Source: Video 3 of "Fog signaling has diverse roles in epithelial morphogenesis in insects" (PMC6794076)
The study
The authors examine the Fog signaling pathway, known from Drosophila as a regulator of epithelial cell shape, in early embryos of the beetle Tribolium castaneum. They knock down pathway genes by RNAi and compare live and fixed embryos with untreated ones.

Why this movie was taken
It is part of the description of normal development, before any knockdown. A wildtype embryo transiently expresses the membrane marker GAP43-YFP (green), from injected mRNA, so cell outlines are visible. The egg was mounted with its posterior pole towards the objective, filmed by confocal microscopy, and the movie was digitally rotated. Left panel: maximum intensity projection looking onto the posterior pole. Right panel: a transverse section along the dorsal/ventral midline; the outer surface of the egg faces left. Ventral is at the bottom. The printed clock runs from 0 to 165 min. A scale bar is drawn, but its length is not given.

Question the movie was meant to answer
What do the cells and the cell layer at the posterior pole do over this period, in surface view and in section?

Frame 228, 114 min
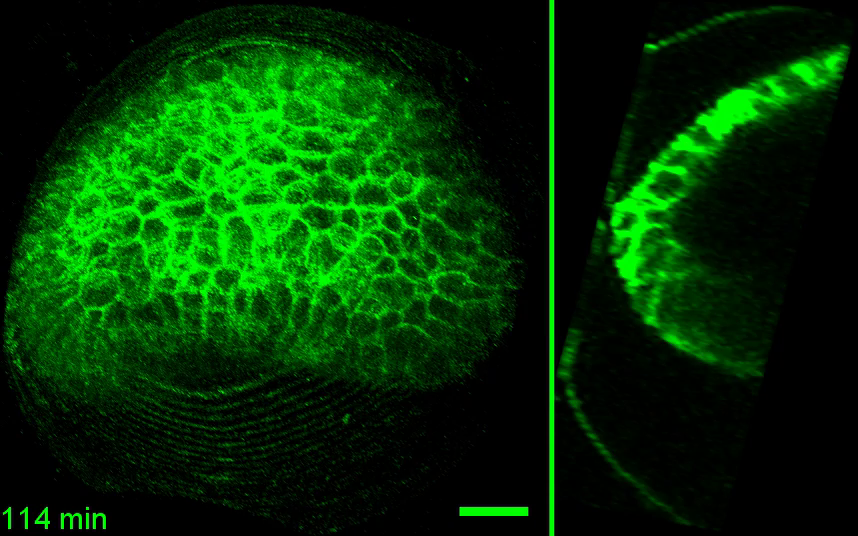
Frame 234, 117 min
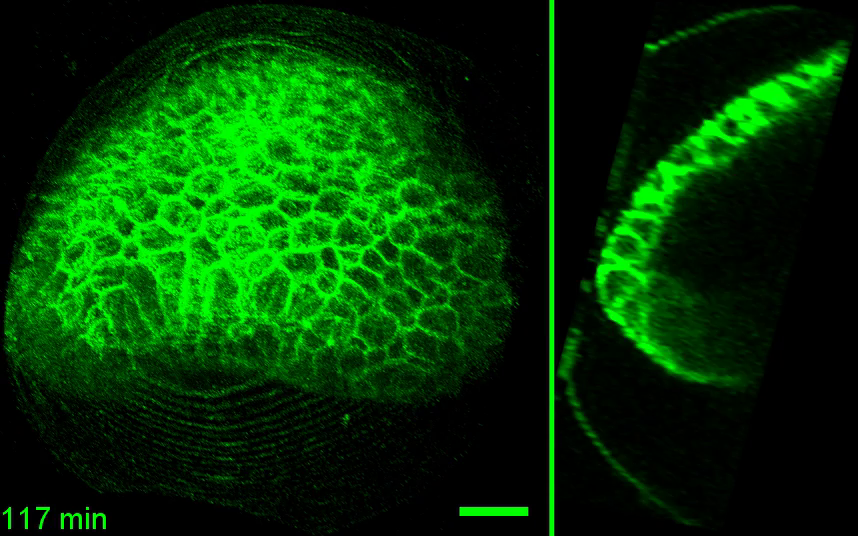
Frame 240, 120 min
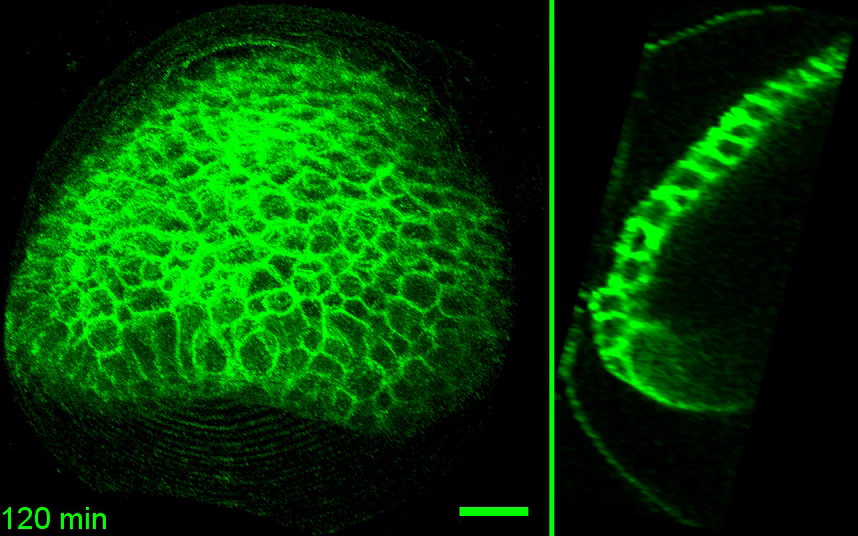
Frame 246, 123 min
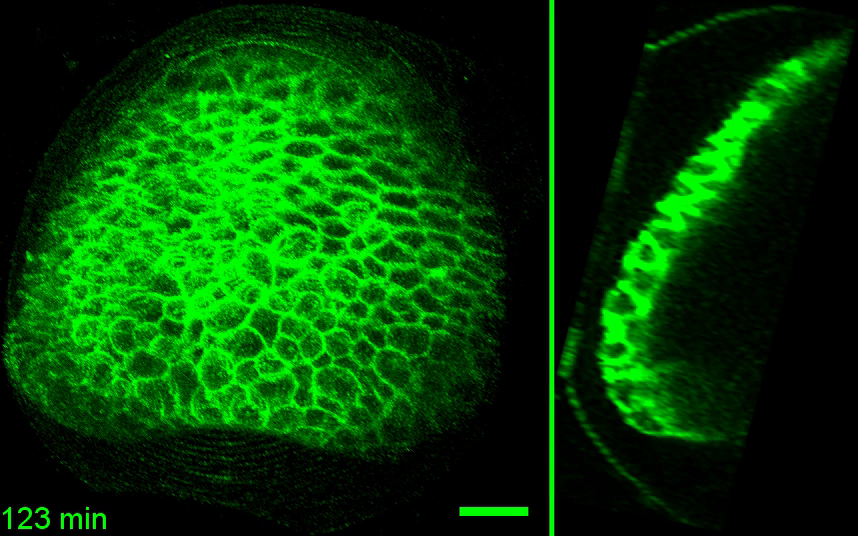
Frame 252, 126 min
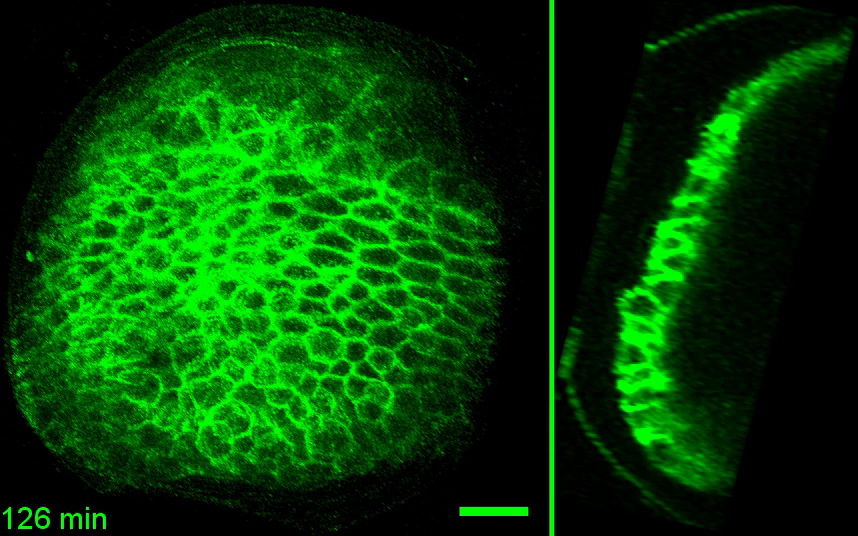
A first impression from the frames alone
Ventral flow switches to a roughly fourfold faster phase after the plate has already sunk. Seen: the notes measure about 0.3 scale bar per 3 min at 72-108 min, a rise from about 111-117 min to about 0.9-1.2 bars, and braking after 144 min. The fast phase starts more than 10 min after the plate floor has left the imaged volume, so visible plate sinking and fastest flow are separated in time. Inference: a second force, or release of a resistance, takes over. Candidates are pull from ahead, spreading serosa behind, yolk flow, or rotation of embryo plus yolk. Even, curvature-corrected movement until about 135 min gives little sign of local stretch or compression, so the sheet does not point to one source.

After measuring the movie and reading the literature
Beetle tissue flow speeds up late
In six normal beetle embryos the cell sheet around the rear of the egg moves slowly at first and then several times faster, steeply in some embryos and gradually in others, at about the stage when the outer covering layer spreads; what drives the change was not tested.

As the beetle embryo forms, a plate at the posterior pole sinks and the tissue dorsal to it rolls over the pole towards the ventral side. The first reader saw this movement become about four times faster after the plate had disappeared. The cause could not be tested: no cuts, no yolk tracking, and no film of serosa and pole together.

The speed-up is real. In Video 3, a new image comes every 3 min without irregular splices. Steps are 20-26 px at 96-111 min, 42 at 114 and 57-77 px at 117-129 min, then braking. Corrected for surface slope and checked by reverse tracking, speed rises from 0.40 to 1.11 scale bars per 3 min, 2.8-fold, or 3.6-fold over 66-90 min. Upper and lower sheet move alike at 114-129 min, but not at 81-90 or 132 min, so the reader's evenness claim is too wide. The plate leaves the imaged volume at about 96-102 min; whether it had stopped sinking is unseen.

All 5 further wildtype embryos measured also speed up late. How sharply differs. Video 3 and one Video 5 embryo rise steeply; two Video 5 embryos and the Video 9 embryo rise gradually. The Video 13 wildtype looks abrupt, on few patches. The Video 5 embryos are still accelerating when the film ends. The one weak fog knockdown reaches no comparable peak, noisily.

In Video 9, where the authors marked serosa cells, speed has a plateau at 75-95 min and climbs about threefold by 130 min, while area per cell grows (r=0.84). I therefore infer that the posterior camera sees tissue carried by accelerating serosal spreading. Against this, strain rate rises less than speed, is flat when the climb begins, and falls at 135 min while speed is still high. In Video 3 the jump also coincides with the lip bulging towards the envelope, so release of a resistance remains possible. I give serosal spreading even odds.

The source paper describes the movement; the passages, Figures 2 and 8 and the reporting form show no speed curve. Figures 1, 3, 9 and 11 stayed unopened because the calls ran out. The nearest paper opened, Jain and colleagues, reports threefold serosal expansion with rising dorsal tension. The quickPIV application results were not read. What remains is a repeatable kinetic detail of a known movement, with variable steepness; a second force is not shown.

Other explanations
1. Release of a resistance, or contact with the envelope (about 0.25). FOR: the lip bulges outward to near the envelope at 108-120 min and brightness rises from 103 to 151 around the jump (1 embryo with a section); 2 of 3 independent Video 5 embryos clearly brighten late; two embryos rise steeply. AGAINST: the third brightens little (50 to 60, then back), contact may follow from flow, brightening may only mean tissue nearer the lens, and Video 9 is smooth. Untested by perturbation.
2. Pull from the Fog-dependent plate (about 0.12 as sole cause). FOR: 1 of 1 weak fog knockdown stays at or below 13 px per step against a wildtype peak of 20-39; sinking may continue out of view. AGAINST: the plate leaves view first; fog also acts in the serosa; few patches passed at either peak (4-17).
3. Yolk flow or rotation of embryo plus yolk (about 0.1). Even motion fits; yolk is unlabelled, so untested.
4. Artefact of slope, drift, splices or mismatch (about 0.03). Spoken against by checks for Video 3; the other movies had no slope correction.

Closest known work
Nearest: PMC7645651 (Jain 2020; passages and first Results opened). Same: the Tribolium serosa expands about threefold over the posterior pole without division, and dorsal laser-cut recoil rises as it expands. Differs: the parts read give areas by stage, not speed against time at the pole.
PMC6794076 (source, opened in part): same movement, no kinetics found.
PMC6047830 (Benton 2018; passages): dorsal-to-ventral whole-tissue flow during germband extension, a later stage.
PMC13569860 (SLICE-2 2026; passages): posterior retraction partly reverses as the serosa expands, matching the outward lip bulge; no speeds in the passages read.
PMC8642913 (quickPIV; first part): 3D flow fields of Tribolium gastrulation. Output was cut before the application results, so a published speed rise there is not excluded.
Munster 2019 (anterior attachment) was met only as a citation.
Left as new, at most: the measured time course at the posterior pole and its embryo-to-embryo difference in steepness.

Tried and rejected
Slope change, drift, splices and saturation as causes: rejected for Video 3. Universal two-phase switch: not supported. Broken-stick beats one exponential in Video 3 (AIC -77 vs -67, break 105 min) and in two independent Video 5 embryos, but not the third (-71 vs -73). In Video 3 the best step model picked an earlier drop at 81 min, not the jump, and in one Video 5 embryo both breaks fell at an early lull, so the fits are weak evidence either way. First contour was contaminated by the envelope and replaced. Four Video 5 panels as four new embryos: rejected, one is the Video 3 embryo. My earlier wording that other embryos are mostly more gradual, and that Video 13 wildtype is gradual, was too strong and is withdrawn.

